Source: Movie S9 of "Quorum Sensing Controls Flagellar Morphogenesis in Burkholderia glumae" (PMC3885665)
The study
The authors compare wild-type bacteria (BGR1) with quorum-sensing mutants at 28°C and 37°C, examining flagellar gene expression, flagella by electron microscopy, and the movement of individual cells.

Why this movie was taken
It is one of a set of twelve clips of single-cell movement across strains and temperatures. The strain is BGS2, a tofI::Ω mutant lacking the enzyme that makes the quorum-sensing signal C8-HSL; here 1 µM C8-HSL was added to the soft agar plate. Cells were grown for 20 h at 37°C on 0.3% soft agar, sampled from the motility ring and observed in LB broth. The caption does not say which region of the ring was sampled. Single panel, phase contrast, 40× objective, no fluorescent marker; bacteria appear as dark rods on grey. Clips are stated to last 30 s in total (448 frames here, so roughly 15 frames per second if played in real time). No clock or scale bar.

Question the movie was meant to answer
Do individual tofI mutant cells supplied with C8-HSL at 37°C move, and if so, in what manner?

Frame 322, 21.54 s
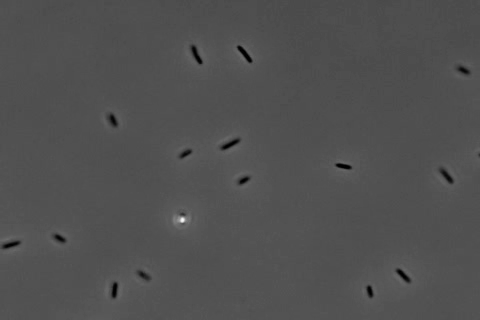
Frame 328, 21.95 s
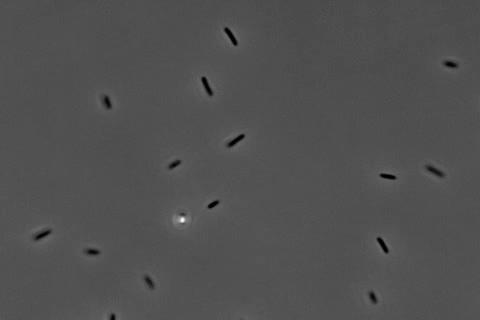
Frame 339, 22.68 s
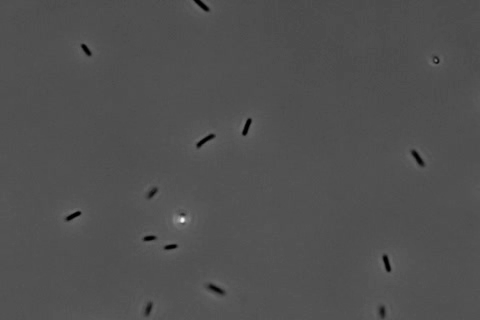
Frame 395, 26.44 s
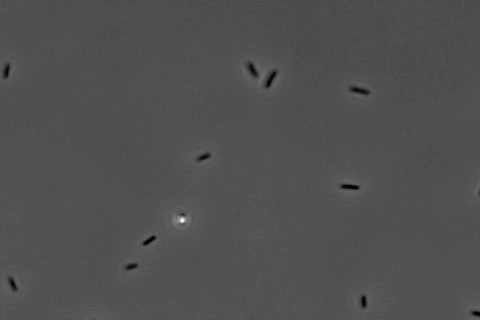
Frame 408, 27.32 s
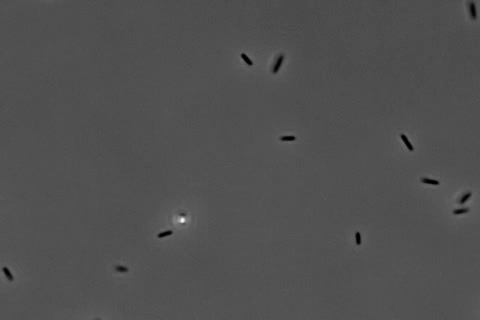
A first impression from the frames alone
Two-speed swimming: reversals alternate between a fast and a slow leg in the same cell. Seen: the long rod runs at about 4.4 body lengths per second, stops near 21.6 s, backs up at about 0.8 for roughly 6 s, then reverses near 28 s and runs at about 4.6 without turning its body over. In the notes' tracking, 21 of 25 reversals with at least one fast leg changed speed more than twofold. Because the original speed returns, a failing motor or loss of flagella cannot explain it. Established: some polar swimmers go slower when a polar bundle pulls or wraps around the body, and surfaces can also make forward and backward speeds differ. Inference: B. glumae may have a wrapped or puller mode. Wild type showed the asymmetry in only three of seven reversals in the notes' comparison, so a strain or signal effect is possible but statistically weak. At least one reversal, near 22.1 s, was almost speed-symmetric.

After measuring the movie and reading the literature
Rice pathogen swims fast one way, slowly back
In one film of the rice pathogen Burkholderia glumae (a signal-supplied tofI mutant at 37°C), 20 of 23 scored cells changed speed more than twofold when they reversed without turning round; the cause was not seen, and similar two-speed swimming is known in other polar-flagellated bacteria.

What cannot be tested comes first: flagella are invisible and distance from the glass is unknown, so the slow leg's cause is inferred.

Polar-flagellated bacteria often back up by reversing their motors. In this clip of Burkholderia glumae (tofI mutant plus C8-HSL, 37°C), the speed change on reversal is real. I removed duplicated frames and measured each rod's velocity along its own axis. The named rod ran at about 7.1 px per frame, backed up at about 1.2 for some six seconds, then ran at 7.3, with no U-turn. Twenty of 23 cells changed speed more than twofold, 17 of 20 after excluding crowded tracks. By event it is 31 of 35, with medians of 4.57 and 1.51 body lengths per second. Order is balanced, so cells are not just running down. Apparent length and contrast are equal on both legs, and a fixed dot is stable, which excludes depth tilt and stage drift.

Strict alternation is weaker than the title suggests. Only 5 of 14 three-leg sequences changed more than twofold both times, plus the named cell; two cells did not regain speed, and five had fast legs scored in both body directions.

Other clips: 4 of 14 cells in wild type at 37°C, 2 of 11 in this strain plus signal at 28°C, 3 of 12 in wild type at 28°C. Each is lower than here, with nominal P below 0.001, or about 0.01 after filtering. But the mutant without signal at 28°C shows it in 4 of 6 cells, not distinguishable from this movie (P = 0.25 and 0.54). With one clip per condition and only three to seven filtered cells in each comparison clip, no rule for temperature or signal follows. Wild type at 37°C was also sampled more coarsely, about 0.12 s per distinct frame.

A pulling or wrapped flagellar state is the likeliest cause. Relatives wrap on switchback, but B. anthina does not. H. pylori alternates similarly at a ratio of 1.5-1.6; in P. putida push and pull are equal and only wrapping is slow. Surface hydrodynamics stays open: turning showed no handedness, but that test was not validated.

The source paper reports only recovered normal swimming; Figure 5I shows untimed paths. I found no report for B. glumae, though the 2018 paper on Burkholderia wrapping could not be opened. What is new is the species and the size of the ratio, not the kind of behaviour.

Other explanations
(1) Surface hydrodynamics making the two directions unequal, about 30%. The test, opposite handedness of turning, found none: slow legs 13/25 positive, fast legs 29/47; but it was never validated on a known surface swimmer, so it does not exclude this. Mostly symmetric S7, with stuck debris in view, speaks against it only if S7 was filmed near glass (inference). (2) Tilt in depth, under 3%: needs apparent length to fall to about 0.35; measured 0.99. (3) Flow or drift, under 3%: fixed dot stable; mean slow-leg vector (0.43,-0.30) px/frame. (4) Tracking swaps or duplicate frames as the whole cause, under 3%. (5) Failing motor or lost flagella, under 5% in cells that regain speed; not excluded in T28 and T36. (6) Flagella at both poles, about 5%: bipolar cells are reported in I-region mutants at 28°C; C8-HSL restored polar placement.

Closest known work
Nearest opened for the kinematics: PMC7834020, H. pylori, alternate fast and slow legs at each reversal, ratio 1.5-1.6, seen without labelled filaments; here the ratio is about 2.7 and the alternation less regular. Nearest opened for relatives: PMC12820085, 13 Burkholderia sensu lato and allied species; C. insecticola unwrapped one way and wrapped the other in narrow channels, B. anthina not wrapping; no keyword hit for B. glumae in the text (its Table S1 not seen). PMC5711944, P. putida: wrapped 15.5 µm/s, slower than push and pull, which do not differ. Not opened: PMC5864224 (Kinosita 2018, Burkholderia sp. RPE64; unavailable); PMC6158295 (H. suis, search opening only). What is left as new: the species, B. glumae, and a larger ratio; not the kind of behaviour.

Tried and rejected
Rejected as causes: duplicate frames, stage drift, flow, tilt, tracking swaps. Robustness: six threshold settings. Inconclusive: handedness test for surface effects (not validated); same-direction speed steps as a sign of pull-to-wrap changes (six across a pause, six within a leg; not audited, not claimed). Not tested: flagellar configuration, distance from glass, true frame rate (within-cell ratios do not need it).

